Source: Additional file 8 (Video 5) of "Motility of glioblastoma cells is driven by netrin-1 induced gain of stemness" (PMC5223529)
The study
The authors test what the secreted guidance protein netrin-1 does to human glioblastoma cells, using patient tissue, mouse xenografts and cultures in 3D gel.

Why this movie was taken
It is one of three films of mixed spheroids that differ in what the U251MG cells express. Here primary human glioblastoma stem-like cells (GBM9, unlabelled) were mixed 1:1 with U251MG glioblastoma cells (GFP, green) expressing NTN1(II)FH, a tagged central fragment of netrin-1 used to interfere with netrin-1 signalling. GFP marks the U251MG cells; it is not an activity reporter. The spheroid was embedded in Matrigel. Single panel: transmitted light with green fluorescence overlaid, 10x objective. The printed clock runs from 0 h to 23 h 18 min, about 19 min per frame on average (the text says 30 min). Scale bar 200 µm. The treatment is known from the caption and file number only; no label in the frames confirms it.

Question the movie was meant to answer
Do cells move out of the spheroid into the gel, how far, and are the cells at the front green or unlabelled?

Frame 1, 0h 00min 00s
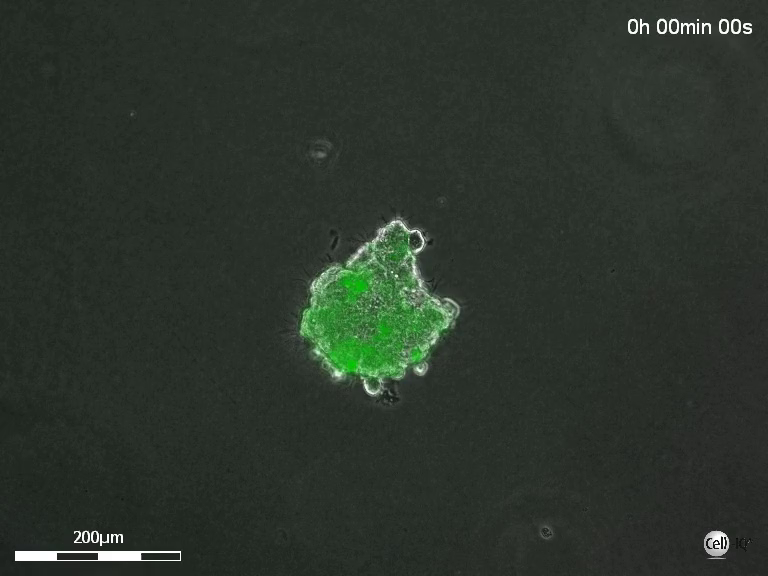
This is a small mixed tumour: unlabelled GBM9 stem-like cells and GFP-marked U251MG cells, held together by cell-cell adhesion and surrounded by Matrigel, a laminin-rich basement-membrane gel. To leave, a glioblastoma cell must extend actin-based protrusions, grip the matrix through integrins, loosen its neighbours, and squeeze through or digest the gel. Netrin-1 is a secreted, laminin-related protein that acts through receptors such as DCC and UNC5 and can alter adhesion and motility. Because the U251MG cells should secrete the interfering fragment, it could act on both them and their GBM9 neighbours. The film tests whether either population still invades, and which one leads.

At this point invasion has not begun. The cells form one compact, pear-shaped aggregate, roughly 190 µm across, with no migrating cells or strands in the surrounding gel. The surface is already active, though: fine processes some 20 µm long bristle from the margin, probably filopodia-like extensions probing the matrix. GFP spreads through most of the mass with a few intense patches, probably high-expressing cells or clusters, but out-of-focus light prevents sorting the interior cell by cell. Several rounded bodies at the rim lack clear GFP; they could be loosely attached GBM9 cells, or dying cells or blebs.

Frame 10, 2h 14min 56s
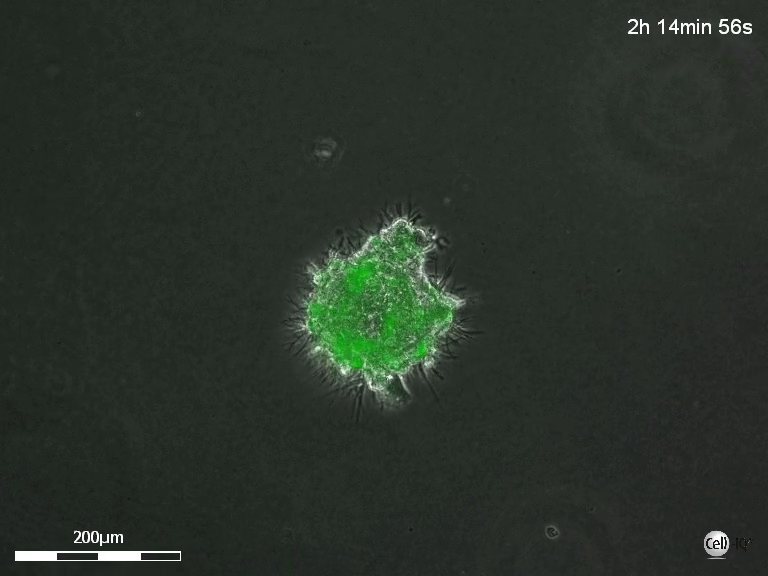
The surface cells are moving from probing the gel to gripping it, but no cell body has clearly left. Sparse bristles have become a nearly complete fringe of radial processes, which filled in mostly after about 1 h and is still lengthening; most reach 25-35 µm and a few about 45 µm. Filopodia can grow by micrometres per minute, so this slow net gain suggests repeated extension and retraction, with some processes stabilised, probably by integrin adhesion to laminin. The body of the aggregate has barely changed size, so cell-cell cohesion still holds.

Several rounded rim bodies have flattened or merged into the margin, and one on the flank has become a pointed, process-bearing tip. That favours live cells attaching and spreading over dying cells, at least for these. At the base, a dark granular body that lay just off the margin at the start was joined to the mass by about 1 h and is now a wedge with faint GFP, perhaps a U251MG cell starting outward or neighbours spreading onto that body. The processes show no clear GFP, but they are too thin to assign to either population that way.

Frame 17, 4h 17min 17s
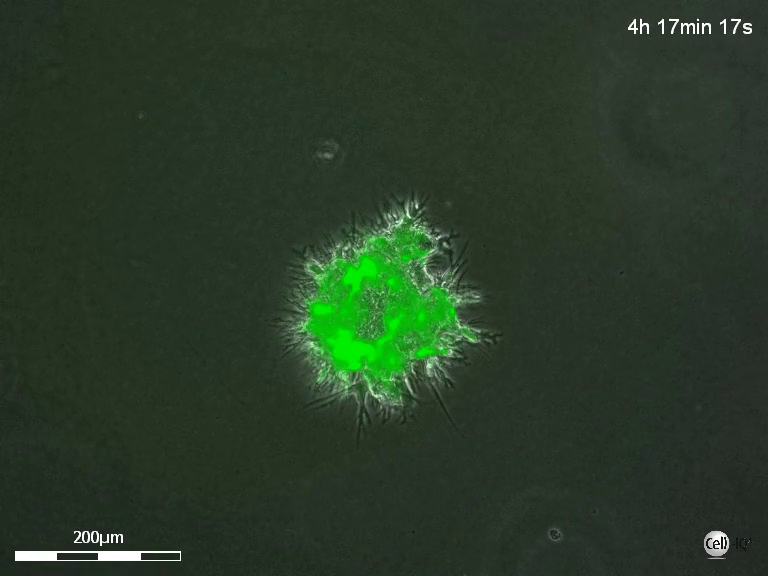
The rim cells are turning thin probes into sturdier leading processes, the step before a cell body can follow into the gel. The fringe has thickened and lengthened: many processes now have broad stems, some fork at their tips, and the longest, at the base and flank, reach about 50-60 µm. Forking probably means that a process tries several grips on the laminin network; those that hold can carry traction, and microtubules may enter and stabilise them.

On the flank, a tapered extension containing GFP now projects beyond the margin, so at least one U251MG cell is among the first to advance, though it is still attached. Most thinner processes remain unassignable. The basal wedge has gained processes but moved little, and the core is no wider: this is still anchorage and early outgrowth, with no cell detached.

The abrupt GFP rise between about 3 h and 3.6 h comes with a brighter background, so it reflects acquisition or display rather than new expression.

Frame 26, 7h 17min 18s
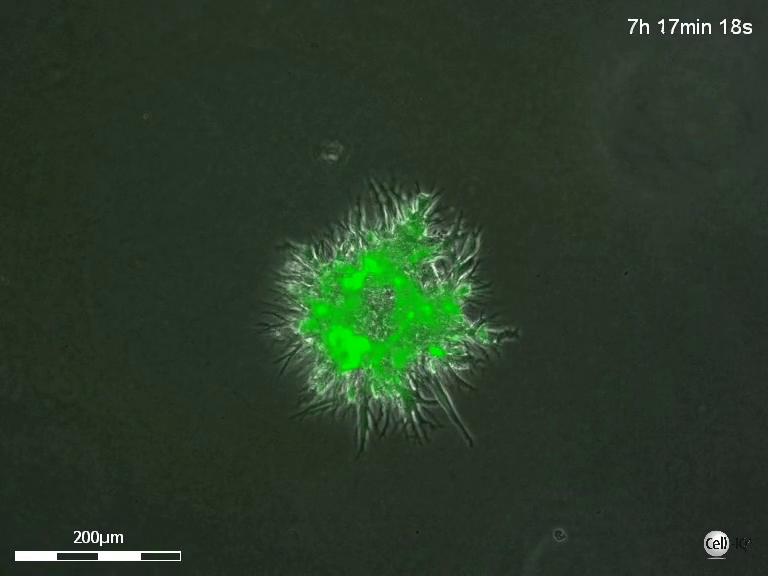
The rim cells are beginning to move cytoplasm, and probably cell bodies, into the processes they anchored earlier. The invading fringe has advanced about 15-20 µm on most sides in three hours, and fine bristles along the upper margin have become stout processes about 40-50 µm long. This is gradual, as expected if myosin-driven traction must pull each cell against both the gel and its neighbours.

The long basal process shows the change best: it was a thin thread and is now a thick shaft reaching roughly 80 µm into the gel. It shows no clear GFP, so it may belong to a GBM9 cell. On the flank, the GFP-containing extension has formed a small swelling 10-15 µm farther out, behind a non-fluorescent-looking tip, and the upper corner has narrowed into a GFP-containing point. U251MG cells therefore share the early front with GFP-poor, possibly GBM9, outgrowths. Everything remains connected to the mass, with no detached cell.

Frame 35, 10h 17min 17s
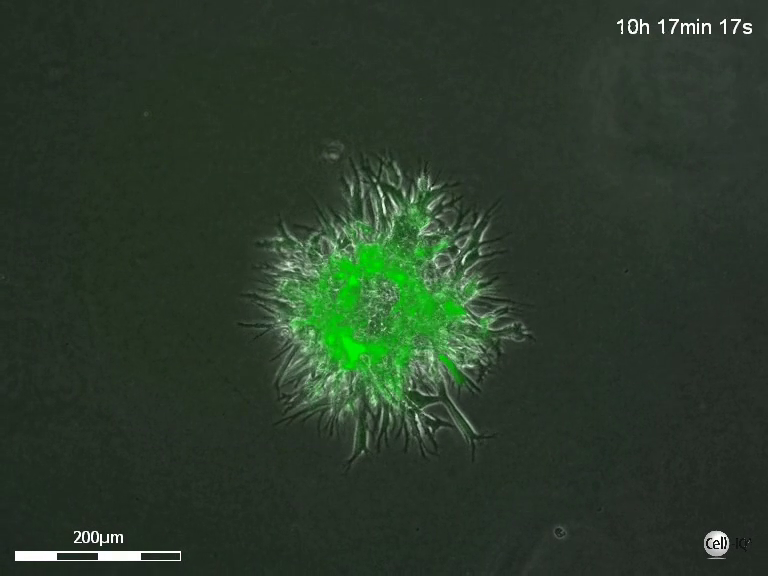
The rim cells are now carrying the whole front outward while staying attached. Processes have advanced about 15-30 µm, most at the top, and look like a radial crowd of elongated, branching cells.

One strongly GFP-positive U251MG cell shows the change in shape clearly. It was compact at the lower flank, began elongating after about 8 h, and by 9.3-9.6 h was a spindle roughly 45-50 µm long pointing outward; its centre has since moved about 20 µm from its position at 7.3 h. Polarised actin protrusion at its outer end, with myosin contraction behind, probably drives this. It still lies inside the outermost fringe.

The long basal process gained little reach but forked at its tip and branched near its base, probably testing new adhesions before committing to a path. On the flank, the GFP-poor tip advanced nearly 20 µm while the GFP-containing swelling behind barely moved, so they may be different cells.

The fringe has widened beyond the GFP-rich core, suggesting GBM9 cells dominate the edge, although dim U251MG processes could be missed. The bright patches have shrunk, but spreading, bleaching or focus could explain that.

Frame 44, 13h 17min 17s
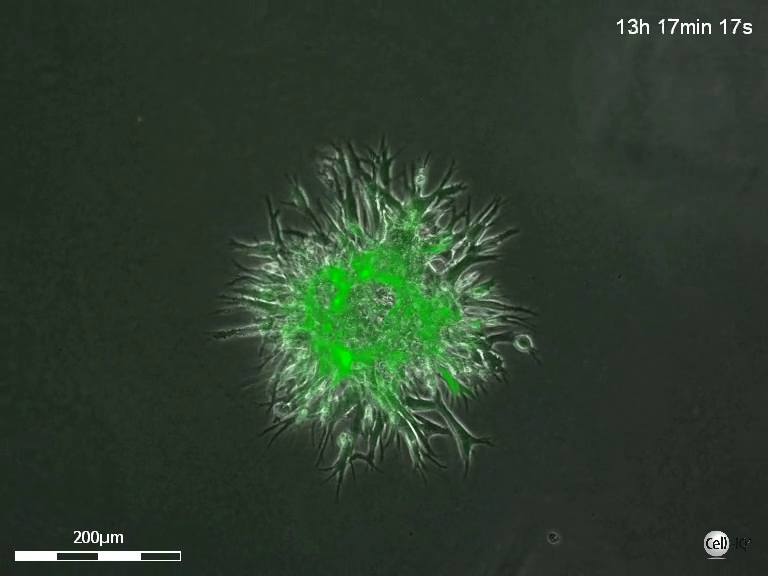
Cell bodies are now following their processes outward, so the rim is shifting from outgrowth towards true invasion. Near the base, a rounded cell body with dim GFP appeared around 11 h and travelled roughly 30 µm outward by now, along the stem of a process already forked ahead of it; it is probably a U251MG cell. The anchored tip probably pulls while myosin squeezes the nucleus, the stiffest part, through the gel, a role modelling gives myosin II in glioma cells (PMC5293275).

The fringe gained a further 15-30 µm on the upper, opposite and basal sides, with the whole now about 390-430 µm across. The bright U251MG spindle moved about 20 µm outward, much like the fringe, while shortening slightly.

Advance is uneven, however. The long basal process gained only about 10 µm, so early reach does not guarantee progress. On the flank, the GFP-poor leading tip began rounding at about 10.5 h, briefly showed two abutting round profiles, and was one smooth body by about 12 h, then stalled. It kept its shaft and now bears a short forked process, which makes death unlikely; blebbing with lost adhesion or mitotic rounding could explain the pause.

The outermost thin tips remain largely GFP-poor, and no cell has clearly separated.

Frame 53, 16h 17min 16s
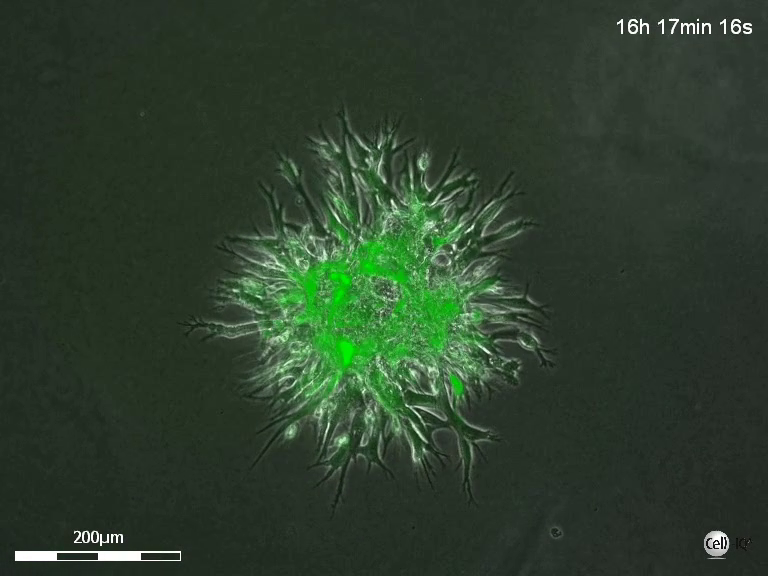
The rim cells are still invading as a connected radial crowd, and tips that had paused are starting again. The fringe gained another 20-40 µm on most sides and now spans about 450-490 µm, while the GFP-rich core barely widened.

The GFP-poor flank cell that had rounded up and stalled extended its short forked process into a branched one by about 14 h, and its body is narrowing again. It is therefore alive; it probably lost and regained adhesion, or rounded for division, though two daughters cannot be distinguished. The long basal process has favoured one arm of its fork: that arm grew nearly 40 µm, the other about 10 µm, as expected if the firmer adhesion wins. On the opposite flank, a thin process became a thick, fork-tipped shaft reaching about 40 µm farther.

By contrast, the bright U251MG spindle shortened into a compact body about 30 µm long and advanced less than 10 µm. The thinnest leading tips stay near background in the GFP channel, but the body that led the basal advance and a small oval body beside a lower shaft both carry dim GFP. GBM9 cells may form many of the tips, then, with U251MG bodies close behind. That oval body shows no visible link to the shaft in this focal plane; otherwise no cell looks detached.

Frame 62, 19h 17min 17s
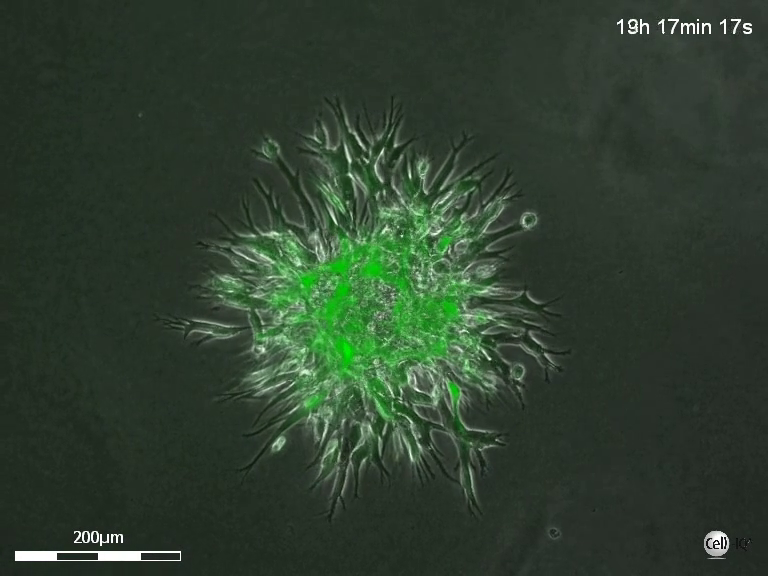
The rim cells continue their connected invasion, with cell bodies following anchored shafts. The fringe gained roughly 10-35 µm at different sites and now spans about 500 µm. The fork-tipped shaft opposite the stalled-cell flank advanced about 30 µm, and two bodies near the upper and lower margins moved roughly 20 µm outward, consistent with forward grip followed by myosin-driven movement of the nucleus.

At the upper flank, a tapered leading tip became beaded and then a round body about 20 µm wide from 17.6 to 19 h, while its shaft remained. Mitotic rounding or adhesion loss is plausible, and early death is not excluded; no daughters are visible. Another round body now lies beside the previously stalled flank cell, after pinching up from a neighbouring outgrowth at about 17.6 h.

The bright U251MG cell sent a GFP-containing process forward to the branch of the shaft ahead, but its body hardly advanced, so its compaction was reversible. Other GFP-positive streaks now extend at the core's edge. The rounded tip and other leading bodies also carry a weak signal, far below the bright cell but above the gel, so they may be dim U251MG cells, or GBM9 cells with some autofluorescence. That weakens the earlier GBM9-leader reading, although the thinnest tips still lack clear GFP. Apart from the oval body beside the lower shaft, no cell looks detached.

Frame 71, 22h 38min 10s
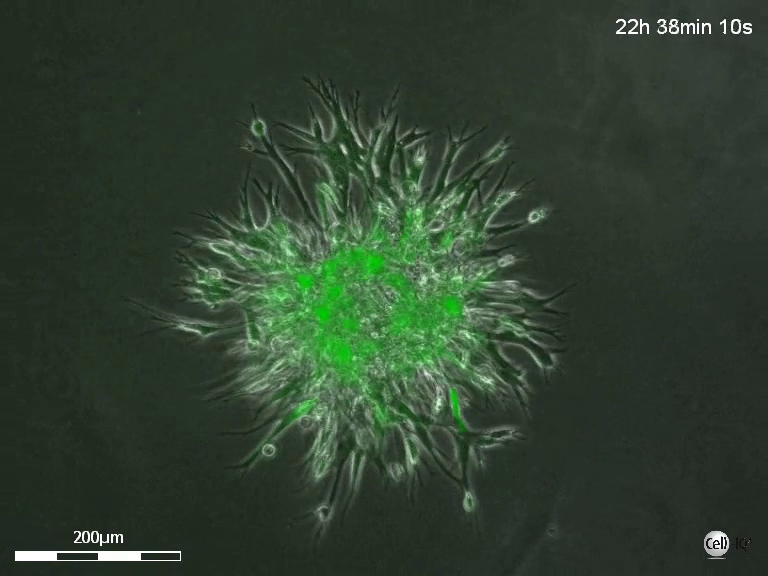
The rim cells are still invading the gel as a connected crowd, and more cell bodies have now reached the outer shafts. The fringe gained about 20-30 µm at the top and at the fork-tipped shaft, almost nothing on the opposite flank, and spans about 535-550 µm. One upper body moved nearly 30 µm outward, and compact bodies now sit near the ends of two lower shafts, consistent with myosin-driven transport of the nucleus toward an anchored tip.

The rounded upper-flank tip stayed round for about three hours, bearing a stub process, then by 22.3 h had become two or three bright lobes in line with its shaft. These could be daughters of a division, blebs, or one cell re-spreading; a 40-minute gap and a focus change hide the transition.

The bright U251MG cell stretched into a 45-50 µm rod by about 21 h. Its front extended along a branched shaft while its rear stayed put, so protrusion outran retraction. GFP also runs along a lower shaft. The front looks mixed: the advancing upper body and one of the two lower bodies carry dim signal, while the other lower body and the farthest thin tips are close to background. Dim U251MG cells and unlabelled GBM9 cells probably both lead, unless autofluorescence explains the weak signal. The softened core signal is largely focus. No shaft-borne cell has detached, and this film alone cannot show whether the fragment slowed invasion.

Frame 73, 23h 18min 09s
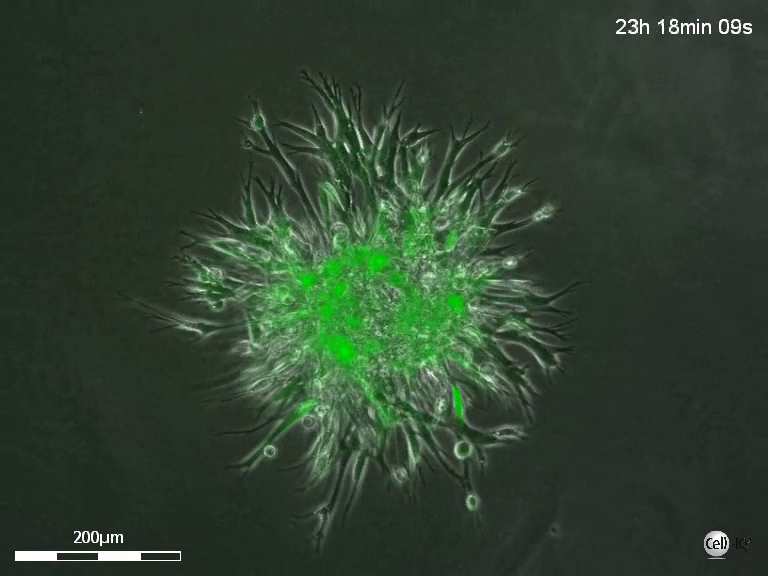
The rim cells are still invading as a connected crowd, and some change shape within minutes while their anchored shafts persist. On the branched shaft just ahead of the bright U251MG cell, a much dimmer but faintly GFP-positive cell body swelled to an oval by about 23 h and then rounded to some 22 µm. Rising cortical tension could do this, as in cells entering mitosis (PMC7423972), or after adhesion loss; no division is visible before the film ends. The bright cell stays a separate, shorter rod, so that shaft probably belongs partly to this neighbour.

Of the two upper-flank tips, the lobed one has stretched further along its shaft, while the opposite one is still a round body with several short processes. Processes on the round one favour a live cell; the lobed one could be a divided, blebbing or re-spreading cell. Most tips gained only 5-20 µm.

Over 23 h the mass grew from about 190 to 550 µm across, placing most outer tips roughly 125-190 µm beyond the original margin and the fork-tipped flank shaft about 210 µm. The thinnest farthest tips lack clear GFP, but some of the farthest bodies carry dim signal and others none, so the front is probably a mixture. No shaft-borne cell has detached, and the fragment's effect cannot be read from this film alone.

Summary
Glioblastoma cells invade by anchoring branched processes in the laminin-rich gel, then bringing their cell bodies along them. Actin growth, integrin grip and myosin traction probably drive this; none was imaged. At 0 h the mixed aggregate was compact, about 190 µm across, with sparse fine processes. By 2-4 h these formed a nearly complete, forking fringe around a mass of almost unchanged size. From about 7 h processes thickened into shafts, and from about 11 h cell bodies could be followed outward. The fringe then spread in all directions, unevenly, reaching roughly 550 µm by 23.3 h. Some cells paused, rounded and, in at least one case, resumed; one well-followed fork favoured one arm. The GFP-rich core, holding many U251MG cells, widened far less than the fringe. Cohesion was loosened but largely kept: cells on shafts stayed connected, and only a small oval body beside a lower shaft had no visible link. Expansion probably reflects mainly migration and outgrowth; any contribution from proliferation was not measured.

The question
The movie answers it partly. Cells do invade: the fringe is established at 4.3 h, cell bodies are moving out by 13.3 h, and at 23.3 h most outer tips lie about 125-190 µm beyond the original margin, with one flank shaft at about 210 µm. Some bodies sit well over 100 µm out. Which population leads is not settled. The thinnest tips are near background, too thin to assign. Among the leading bodies, several carry a dim signal, roughly a sixth of that in the brightest U251MG cell, while at least one of similar size carries almost none. The front therefore probably mixes dim U251MG and unlabelled GBM9 cells, though autofluorescence could add to the weak signal.

The companion films suggest weaker spread here. From similar starting sizes (about 180-195 µm), the median advance at 23.3 h was about 160 µm in this film, against at least 225 µm with control U251MG cells and 210 µm with cells expressing full netrin-1. That fits a restraining fragment, but it is one spheroid per condition, with different image contrast.

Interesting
First, leading cells rounded up. The flank cell was rounding from about 10.5 h, smooth by 12 h, and had a new forked process by 13.3 h, so its rounding was reversible. An upper-flank tip was round from 18.6 to 21.6 h and then became lobed, which could be division, blebbing or re-spreading. A nuclear marker and faster 3D imaging would tell.

Second, the brightest U251MG cell elongated, compacted and re-elongated from 8 to 23 h. It moved about 60 µm outward, mostly before 13.3 h and little while compact, roughly half the fringe's advance over that time. Its rear may release slowly, or neighbours may hold it. The behaviour is clear, but it is one cell. Tracking many cells with actin and adhesion markers, and staining for the tagged fragment, would test this.

Third, the GFP-rich core stayed central as dim and GFP-poor cells spread. The populations may differ in cohesion or motility, bright cells may secrete more fragment and move less, or GFP may simply be hard to detect in thin cells. I am moderately sure of the pattern. Labelling GBM9 in a second colour, with single-type spheroids and replicates, would separate these.

